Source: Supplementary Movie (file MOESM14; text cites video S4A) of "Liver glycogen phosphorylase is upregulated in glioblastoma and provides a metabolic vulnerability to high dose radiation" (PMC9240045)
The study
The authors ask what glycogen breakdown does in the response of human glioblastoma cell lines to ionising radiation. They stably knock down the liver isoform of glycogen phosphorylase (PYGL) with a short hairpin RNA (shPYGL), and compare with cells carrying a non-targeting hairpin (shControl).

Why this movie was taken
It belongs to a set of live recordings of U87MG cells, shControl or shPYGL, with or without radiation. This one shows irradiated shPYGL cells. Red is SiR-DNA, a live dye that binds DNA; there is no other marker. Single panel, spinning disc confocal, 20x or 63x objective (which one is not stated for this file). The methods give one image every 2 min, taken within 72–96 h after irradiation; the dose is probably 12 Gy, but is not stated for this movie. Some frames of the file are repeats. No clock or scale bar is visible in the first and last frames.

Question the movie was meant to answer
How do the nuclei and DNA of irradiated PYGL-knockdown cells look and behave over time, including at any cell division?

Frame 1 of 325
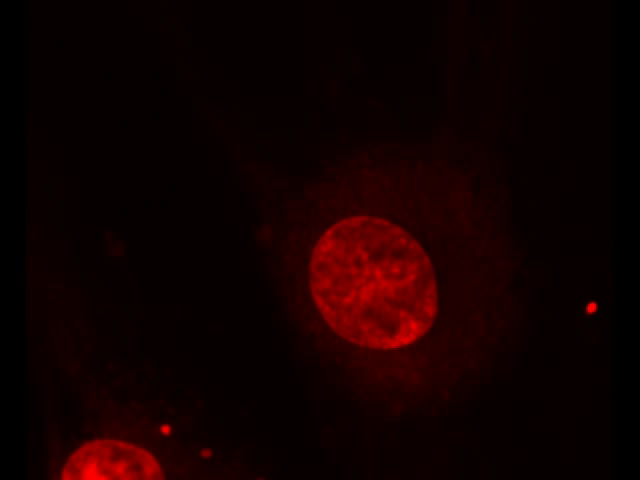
These are U87MG glioblastoma cells, days after irradiation and short of the liver-type glycogen phosphorylase, PYGL. PYGL normally releases glucose-1-phosphate from stored glycogen, which can feed glycolysis or the pentose phosphate pathway, a source of NADPH and nucleotide precursors. Radiation breaks DNA, and checkpoints normally hold a cell out of mitosis while it repairs. In other irradiated cells, dividing with unrepaired breaks leaves fragments and bridges that become micronuclei or misshapen nuclei, often called mitotic catastrophe. The experiment asks how cells behave when they face this damage without normal access to glycogen; SiR-DNA reports only where the DNA is and how compact it is.

The central cell is in interphase: its single oval nucleus has a smooth edge, and its chromatin is a decondensed mesh around darker areas that are probably nucleoli. It shows no condensed chromosomes, and faint dye in the surrounding cytoplasm suggests a broad, spread cell. A neighbour, cut off by the field edge, also has an interphase-like nucleus. Small compact SiR-DNA-positive bodies lie near it, and another lies far from either nucleus. They could be micronuclei from an earlier faulty division, or remains of dead cells; without a membrane marker I cannot assign them. Arrest or cell-cycle stage cannot be read from one frame.

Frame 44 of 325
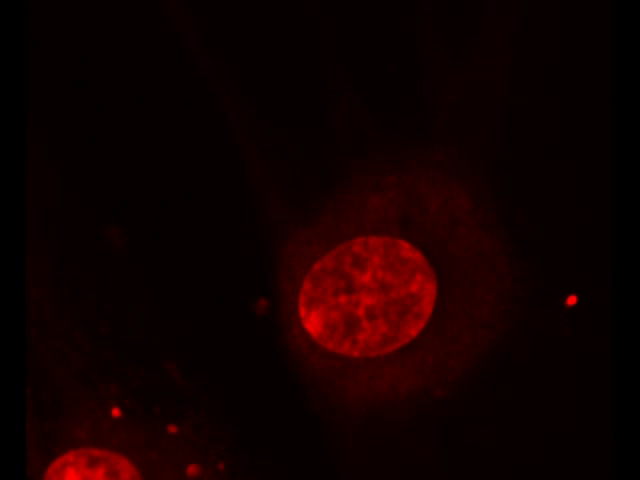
The central cell stays in interphase over this interval, which is about 16 min if images were taken every 2 min, because the file holds each image for six frames. Its chromatin remains a mesh inside an intact, smooth nuclear outline, with no individual condensed chromosomes. The mesh looks slightly coarser at the end, but a small focus change could do this, so I would not call it prophase.

The nucleus does gradually reorient, its long axis swinging by roughly 75° to the opposite diagonal after passing through a rounder shape. Rotation, reshaping, or both would fit. In other cells, dynein on microtubules and actin coupled to the nuclear envelope turn nuclei this way, so the cytoskeleton is probably active here.

The neighbour's nucleus also stays interphase-like. Its small DNA bodies persist nearby, changing spacing, while more come into view near the field edge. This favours their lying in its cytoplasm, as micronuclei or engulfed debris, but does not prove it. No nucleus was seen fragmenting to make them. Lack of mitosis over so short a time cannot show arrest.

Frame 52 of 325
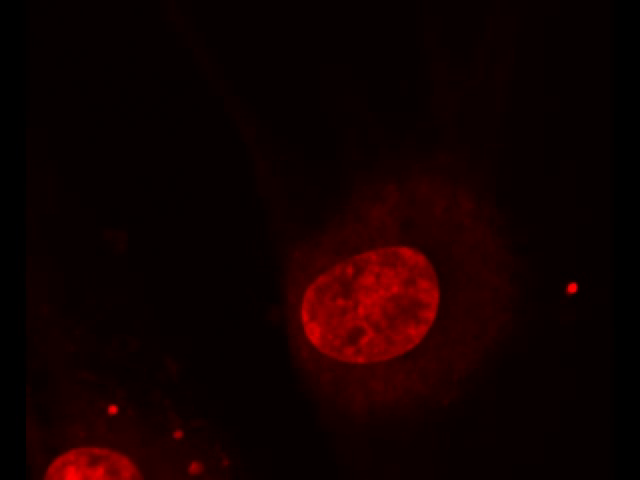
The central cell is still in interphase, but its nucleus is being reshaped: one side has flattened, leaving the oval more tapered, while the envelope outline stays smooth and unbroken. The change happens within one image step, about 2 min. Cytoskeletal forces on a deformable nucleus probably account for it.

The chromatin mesh now looks finer and is arranged differently, with a dense rim around one dark area, probably heterochromatin bordering a nucleolus. A nucleus tilting or a shift in focal plane would bring this into view without any chromatin remodelling, and the fading of a faint body beside the cell is compatible with that. The mesh has not coarsened further, which argues against prophase.

The neighbour's nucleus barely changes, while its DNA-positive bodies shift in different directions. That is real movement rather than stage drift, compatible with jostling in cytoplasm, though their identity stays open.

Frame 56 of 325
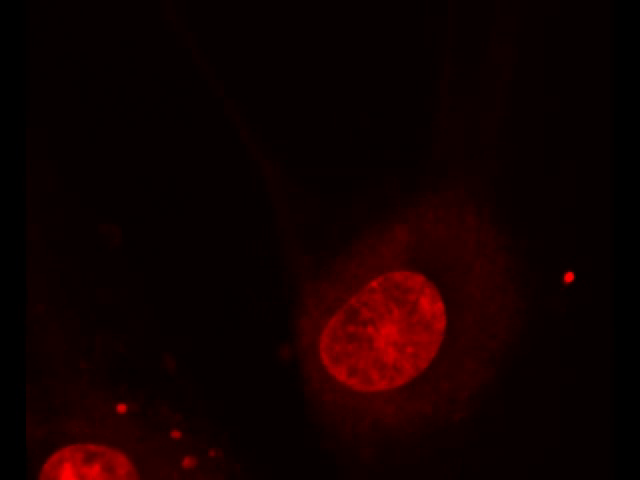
The central cell moves its nucleus while staying in interphase. The nucleus shifts by roughly a fifth of its length, away from the long, thin process, and its axis becomes steeper. The faint cytoplasmic haze draws back on the process side and reaches slightly further on the opposite side, so the cell body is probably shifting too, by actomyosin contraction or migration. The neighbour's nucleus and the distant DNA-positive body move slightly the other way, which rules out stage drift as the cause.

The nuclear outline stays smooth and unbroken, with no condensed chromosomes. The dense rim around the presumed nucleolus is gone and a brighter central patch appears. Such rapid change supports tilting or a new optical plane over chromatin remodelling.

A faint body is again visible beside the cell, displaced in the same direction as the nucleus. It may be carried by this cell, but whether it is a micronucleus or debris remains unknown. The neighbour's bodies persist.

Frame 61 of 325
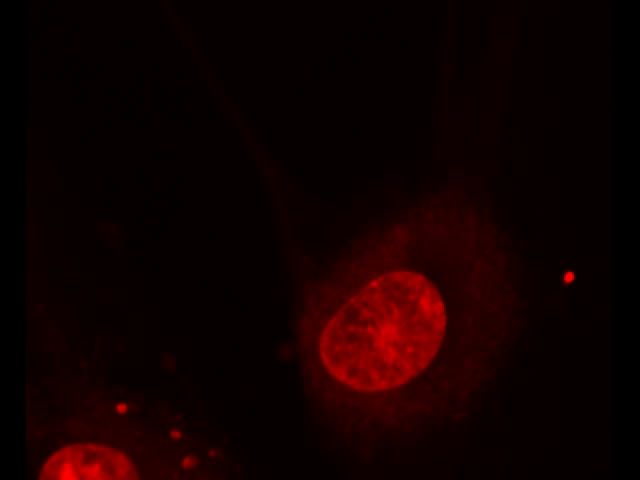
Neither cell changed over this interval, because these frames show one and the same image: the file holds every image for six frames. The central nucleus therefore keeps its position, tapered oval shape and smooth edge, and its chromatin mesh matches strand for strand, down to the bright central patch. The neighbour's nucleus and all the DNA-positive bodies, which moved independently before, are also in exactly the same places.

In living cells, chromatin and small cytoplasmic bodies normally jiggle within minutes, so real stillness of this kind would be surprising. The interval adds no evidence for arrest, nor for lasting stability of the nucleus. The central cell is still in interphase, with no condensed chromosomes or broken nuclear outline.

Because the holding is regular, it does not spoil the timing: each new image stands for one 2-min step, so the shift in nuclear position and chromatin pattern seen just before did take place within about 2 min. Tilting or a new optical plane still explains such a fast chromatin change more easily than remodelling.

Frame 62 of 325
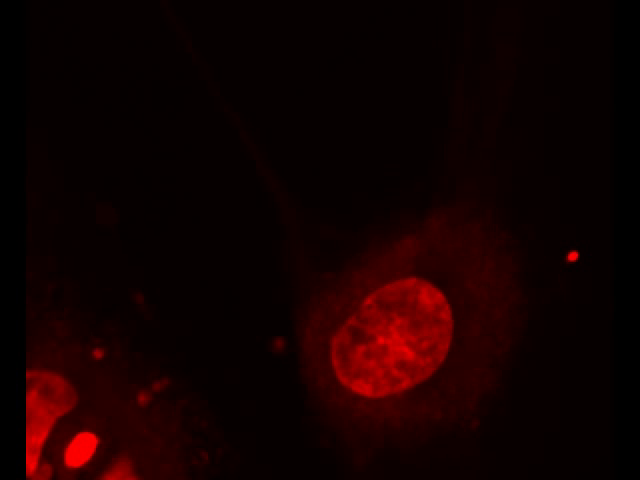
The neighbouring cell has shifted further into view, and its nuclear DNA is clearly abnormal. What I called an ordinary interphase-like nucleus was only a cap; what is probably the same nucleus now shows a broad lobe narrowing into a neck. Beside it lies a small, very bright oval body, probably of tightly compacted DNA, although its signal is saturated and its texture cannot be read. Another DNA mass appears at the field edge.

Several nuclei or fragments in one cell would fit an earlier failed mitosis, but the compact body could also be a dying or engulfed cell's remnant. These structures were out of view before, so their formation was not seen. The small bodies shifted broadly with this nucleus, strengthening the case that this cell carries them. They moved by up to about 0.4 of the central nucleus's length in one 2-min step, which is fast for crawling; a sudden contraction after losing an attachment is a better guess.

The central cell stays in interphase: its nucleus shifts slightly the opposite way, is faintly indented on one side, and its chromatin mesh looks more open, without condensed chromosomes.

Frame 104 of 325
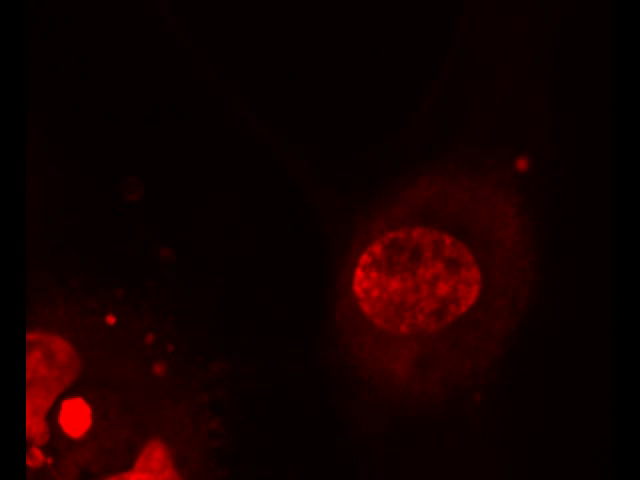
The central cell's chromatin is condensing, and the cell is probably entering prophase, carrying its radiation history towards mitosis without normal PYGL. The fine mesh breaks up into bright granules and short clumps separated by dark gaps, first near the nuclear rim and then throughout. This builds over several distinct images, so a focus shift alone is a poor explanation. In other cells, Cdk1 activation and condensin produce this pattern. Heterochromatin foci in a stressed or senescent cell remain possible, since no separate chromosomes are resolved and the nuclear outline is still closed.

The nucleus also becomes rounder, then widens along a new axis and shifts, while the cytoplasm narrows and the long process fades. Early mitotic rounding would fit, but so would ordinary retraction.

The neighbour's compact DNA body turns from oval to nearly round without dispersing, and small DNA-positive fragments sit beside its lobed nucleus. The isolated distant body moves to the central cell's edge and dims, probably leaving focus, so it is likely mobile debris.

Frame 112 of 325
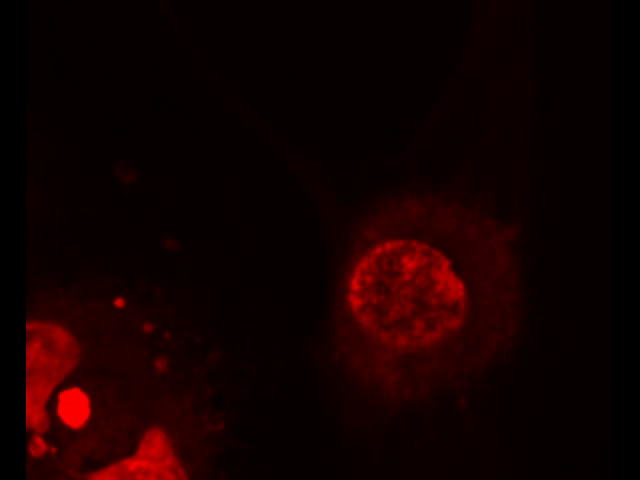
The central cell is probably moving further through prophase: its chromatin now forms short, curved threads and clumps around clear gaps, with DNA still lining the rim, where before it was mostly granular. The change takes place within one image step, about 2 min, so condensation is advancing quickly.

The nucleus has become rounder and gained a sharp notch on one side. In other cells, dynein and centrosomal microtubules dent the nuclear envelope late in prophase, shortly before it breaks down. That would fit here, but without a microtubule marker an ordinary fold is equally possible. The DNA still fills a closed outline, so breakdown is not evident and no separate chromosomes can be counted.

The cytoplasm draws in around the nucleus, consistent with early mitotic rounding. Faint processes still extend from the cell, however, so the process I reported as fading has not been lost. The debris-like body at its edge is no longer seen. The neighbour's compact DNA and lobed nucleus persist, merely shifting.

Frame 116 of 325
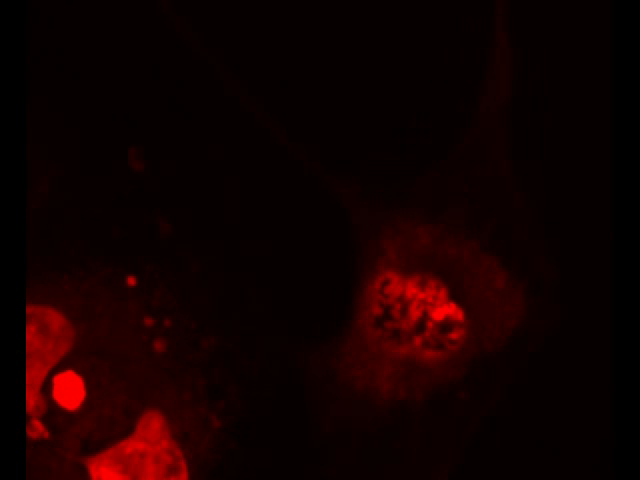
The central cell is probably passing from late prophase towards prometaphase. Its chromatin has condensed into thick, bright threads and clumps separated by wide dark gaps, within a smaller area. Condensed heterochromatin alone now explains this less well, and the thread-like texture argues against apoptotic chromatin, which in other cells usually collapses into uniform masses.

The smooth round outline has become lobed. The earlier notch persists and deepens, with DNA crowded beside it, and a second dent appears. This favours force on a weakening envelope, perhaps from centrosomal microtubules, over a passing fold. Envelope breakdown may be starting, since the fine DNA rim is largely lost, but without an envelope marker it cannot be confirmed.

The cell has not fully rounded: its cytoplasm is angular, with two long processes now clearer, which weakens my rounding interpretation.

The neighbour's nuclear lobes, compact body and fragments shift together, opposite to the central chromatin, fitting one multinucleated cell that remains out of mitosis.

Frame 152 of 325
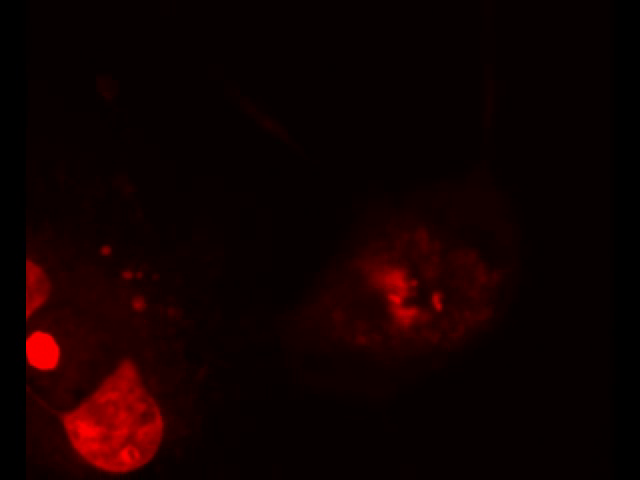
The central cell has probably entered prometaphase. Its chromatin loses the closed outline within the first 2 min of the interval and gathers into a smaller, ragged cluster, as expected once the envelope breaks down and chromosomes are exposed to microtubules. Smooth, dye-poor patches of cytoplasm lie on both sides of the cluster, where a spindle may be excluding organelles. The clumps keep rearranging: an irregular group borders a dark gap, and one bright piece ends up apart from the main mass. This could be an uncongressed chromosome, a fragment from unrepaired breaks, or chromatin joined outside the focal plane. No straight metaphase plate or anaphase appears. Only about 10 min have passed since the outline was lost, too short to call a delay. The cell body becomes more oval and its processes thin, reviving the rounding interpretation; rounding out of focus could also explain the dimmer DNA.

The neighbour stays in interphase and drifts as a unit. More of one nucleus is now visible: it is teardrop-shaped, and a thin DNA-positive strand runs from its corner to small DNA fragments beside the other nucleus. This is probably a chromatin bridge left by an earlier faulty division, although a stretched nuclear tip is possible.

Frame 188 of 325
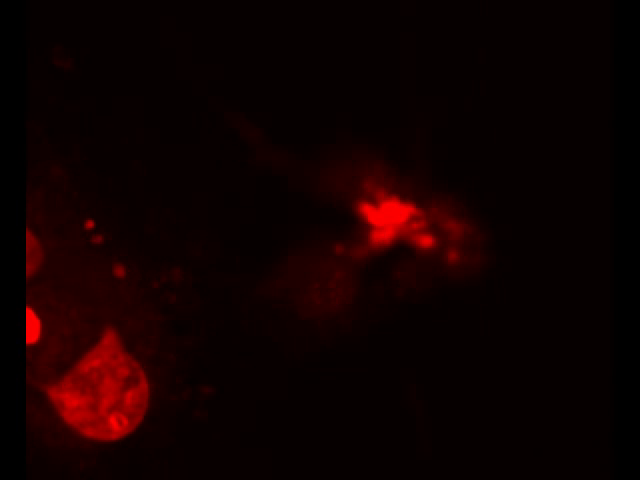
The central cell probably tries to divide without having separated its chromosomes. At first it stays in a prometaphase-like state: the chromatin clumps rearrange around the dark gap, and the piece lying apart keeps its distance while changing shape, which favours a stray chromosome or fragment over a passing focus effect. No metaphase plate forms, and no two matching DNA sets move apart.

The cell body then abruptly stops being oval. A deep indentation splits the cytoplasm into lobes, with a third extension by the end, while most DNA remains as one bright, compact mass where the lobes meet. Smaller pieces trail into two of them. Actomyosin furrows acting around a disorganised, perhaps multipolar, spindle would explain this, as would cortical blebbing at the start of death; neither spindle nor membrane is labelled. The brighter DNA may reflect compaction or better focus.

The neighbour stays in interphase with its teardrop nucleus and strand, drifting with the field.

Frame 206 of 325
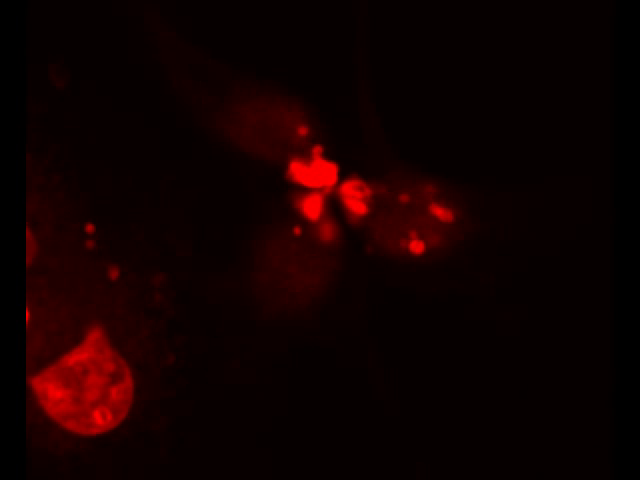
The central cell is probably dividing three ways, with its DNA shared out unequally. The compact mass first stretches into a bridge across the junction of three cytoplasmic lobes. The bridge then narrows and largely parts within about 4 min, leaving a large DNA mass at the base of one lobe and smaller ones at the other two. Several fragments lie deeper inside one lobe, with a single small body at the edge of each of the others.

A multipolar spindle with furrows between its poles would explain the three lobes, which persist and become better defined, making blebbing at death less likely. The main masses lie beside the furrows. That place alone is not abnormal, because in an unirradiated knockdown cell of the same study the two DNA sets also end up on the furrow side of the visible cytoplasm. The abnormal part is that these masses differ in size and were never seen to move apart as matched sets. Unseparated or tangled chromatin was therefore probably pinched by the furrows, and the fragments may be broken or stray chromosomes. Thin links may remain, and complete abscission cannot be seen.

My earlier view of division without DNA separation needs revising: the DNA does part, but late and unevenly. The neighbour stays in interphase.

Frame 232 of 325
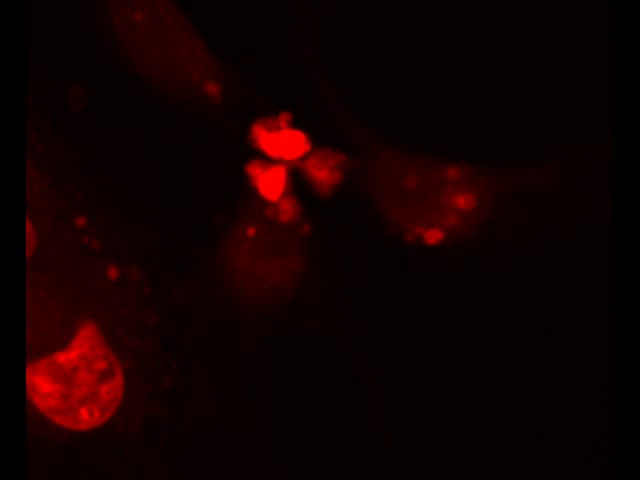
The cell is probably leaving mitosis, with its three lobes crawling apart as if they were daughters while most of the DNA stays behind at their junction. The upper lobe stretches and moves away, the lobe opposite spreads and sends out a long process, and the third moves least. Such spreading is typical of mitotic exit and argues against blebbing at death.

Each lobe carries small DNA bodies away with it, roughly doubling their distance from the main masses in two of the lobes. A faint gap now lies between the largest mass and its lobe, so that DNA may sit in a thin neck or be nearly cut off. This weakens my view that the main masses lie at the bases of the lobes as daughter nuclei. The lobes could inherit mainly micronucleus-like fragments, although thin connecting cytoplasm may be invisible.

The two brightest masses remain compact. The third dims and fans out, through decondensation or defocus. The neighbour stays in interphase.

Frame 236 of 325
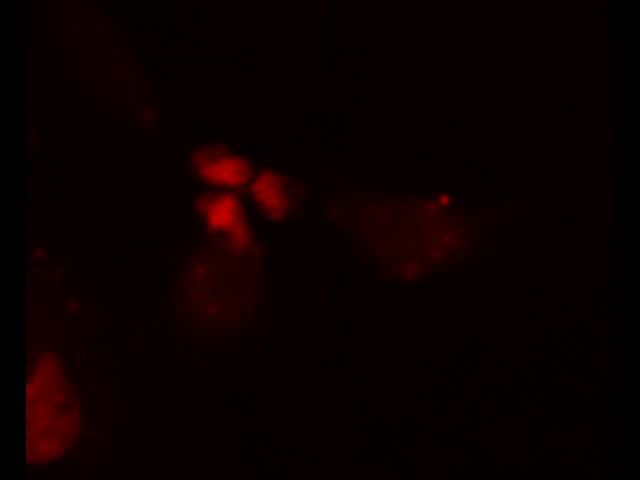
The three lobes keep moving apart while the main DNA stays behind at their junction, so this probable mitotic exit is continuing with faulty segregation. Set against the drift shared with the neighbour, the lobe holding most fragments moves farther out and the upper lobe slightly, each carrying its small DNA bodies.

At the junction, dark clefts still separate three main masses, which now look similar in brightness and faintly mottled. They could be starting to decondense as envelopes reform, but the neighbour's nucleus dims too, so a change of focus or signal explains much of the loss of brightness. The third mass, which had seemed to fan out, is now compact and wedge-shaped; its earlier dimming was therefore probably defocus.

The mass facing the lower lobe now forms a tail continuous with a formerly distinct clump, reaching that lobe's edge. This weakens my suggestion that the lobes inherit mainly fragments: this lobe at least may receive a main mass. Abscission cannot be seen. The neighbour stays in interphase.

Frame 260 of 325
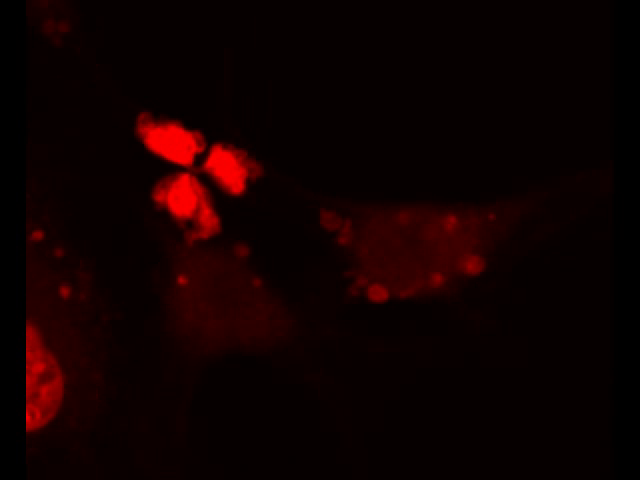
The three lobes are spreading as separate-looking daughters, but their main DNA masses remain tethered at the junction, so segregation is probably still incomplete. Fine DNA-positive strands now meet between the masses, supporting unresolved chromatin bridges and correcting my description of the DNA as largely parted. The upper lobe moves almost out of view with a small cluster of DNA bodies, while the other two flatten and extend processes, as adhering cells do after mitosis.

The masses have bright cores and knobbly, looped edges, which would fit envelopes reforming around tangled chromosomes as multilobed nuclei. Sharper focus explains much of this detail and the brightening, since the neighbour's interphase nucleus sharpens too.

The fragment-rich lobe holds several rounded bodies, probably micronuclei. Another body appears between this lobe and the nearest mass, then reaches the lobe's near edge. Chromatin may be drawn along a cytoplasmic neck, though its release from the mass was not seen.

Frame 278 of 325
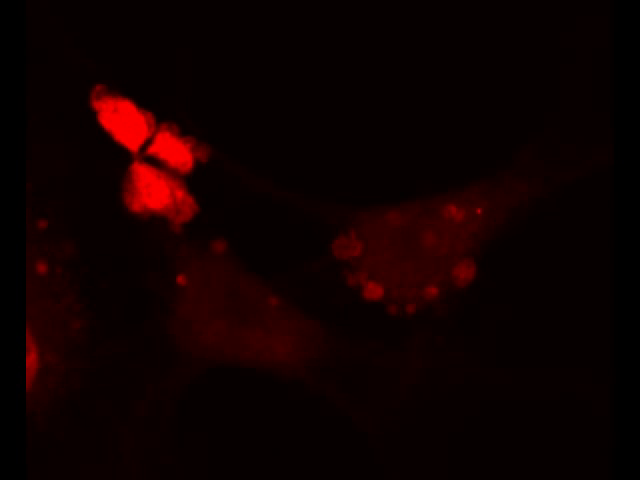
The three daughters keep spreading while their main DNA masses remain gathered at the junction, so the failed segregation is not being resolved. Allowing for the drift shared with the neighbour, the fragment-rich and lower lobes move farther from the masses. The masses themselves pack closer, with the gap between two of them narrowing to a slit and their points still meeting, as unresolved chromatin or a shared cytoplasmic remnant would hold them. The lower mass loses its distinct core and tail and becomes one broad fan, through partial decondensation, rotation or refocus.

A faint cytoplasmic strand runs from the right-hand mass to the fragment-rich lobe, supporting a thin neck and making complete separation there less likely. That lobe's DNA bodies, some newly in view, lie mostly around its edge, with no normal nucleus. One is larger and lumpier, perhaps from neighbouring fragments clustering. They are probably micronuclei, although envelopes are unlabelled. The upper lobe's bodies have left view, and the neighbour's interphase nucleus is nearly out of the field.

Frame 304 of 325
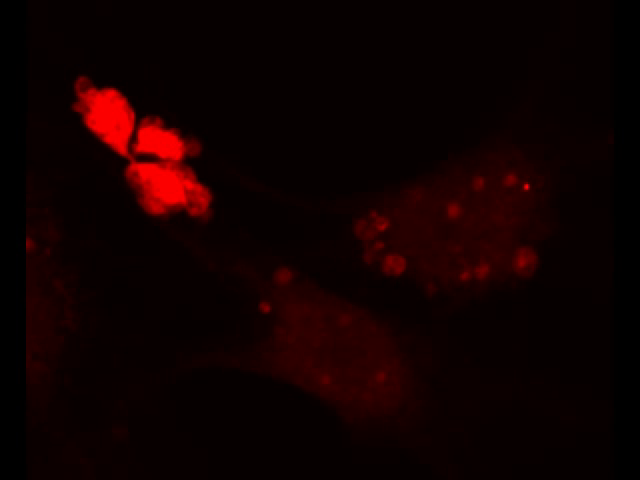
The lower daughter is now crawling away from the main DNA, so the cytoplasm keeps dividing while most of the genome stays tethered at the junction. Its cell body moves well clear, mostly late in the interval, taking its small DNA bodies along and leaving only a faint strand toward the masses. This weakens my earlier suggestion that this lobe receives a main mass: like the fragment-rich lobe, it contains no normal nucleus, although a thin neck may still join it to one.

The fragment-rich daughter flattens and broadens, losing its tapered extension. Its DNA bodies spread apart, one close pair separating and the lumpy body resolving into several smaller ones. Several are round with mottled or ring-like DNA, which fits envelope-bound micronuclei decondensing.

The three masses still meet at their points, so unresolved chromatin probably holds them. Together they cover about an eighth more area than at the start of the interval, as nuclei swelling and partly decondensing would, though better focus or dye uptake could add to it. Their rounded outgrowths, one nearly detached, suggest multilobed nuclei forming around tangled chromosomes. The neighbour's nucleus has left view.

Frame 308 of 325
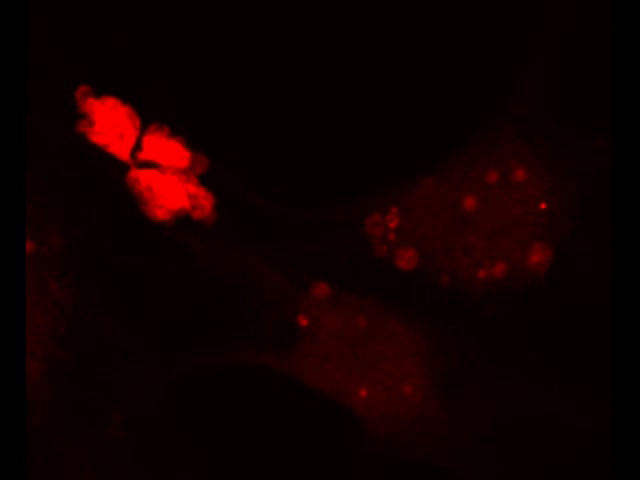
The lower daughter keeps crawling away from the main DNA, so cell movement continues while segregation stays unresolved. It advances much farther than the masses or the fragment-rich daughter, and still carries its small DNA bodies, none of which looks like a normal nucleus. The two bodies at its trailing edge move more than most of those inside, which fits the rear being pulled in by actomyosin as the front advances. Faint cytoplasmic strands still run back toward the masses, so abscission remains unproven.

The fragment-rich daughter shifts slightly farther away. Most of its probable micronuclei move together with it, but one tiny bright body moves in a different direction, so it is probably a loose fragment or debris in the cytoplasm.

The three masses drift slightly but keep their shapes, and their points still meet, as persistent chromatin bridges would explain. The outgrowth I called nearly detached now abuts its mass, so a bud still joined to it is likelier. No further decondensation is clear.

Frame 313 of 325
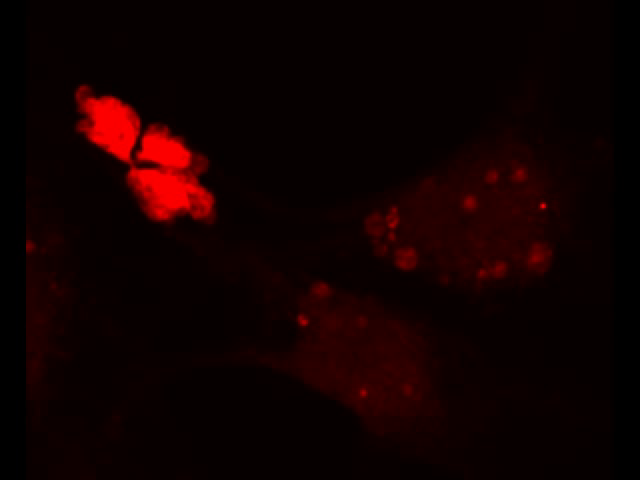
The cells did not visibly change over this interval. The three tethered DNA masses keep the same outgrowths and still meet at their points, and the two daughters in view keep their outlines. Every probable micronucleus holds its place, down to the mottling inside the larger ones.

The lower daughter had just been crawling, and the tiny loose body in the fragment-rich daughter had been moving on its own course. Both being perfectly still at once most probably means one image is repeated, not that the cells have paused. The interval therefore cannot show that migration has stopped, that the chromatin tethers are stable over time, or that decondensation has stalled. The unequal, unresolved segregation described before stands as it was, with abscission and nuclear envelopes still unproven.

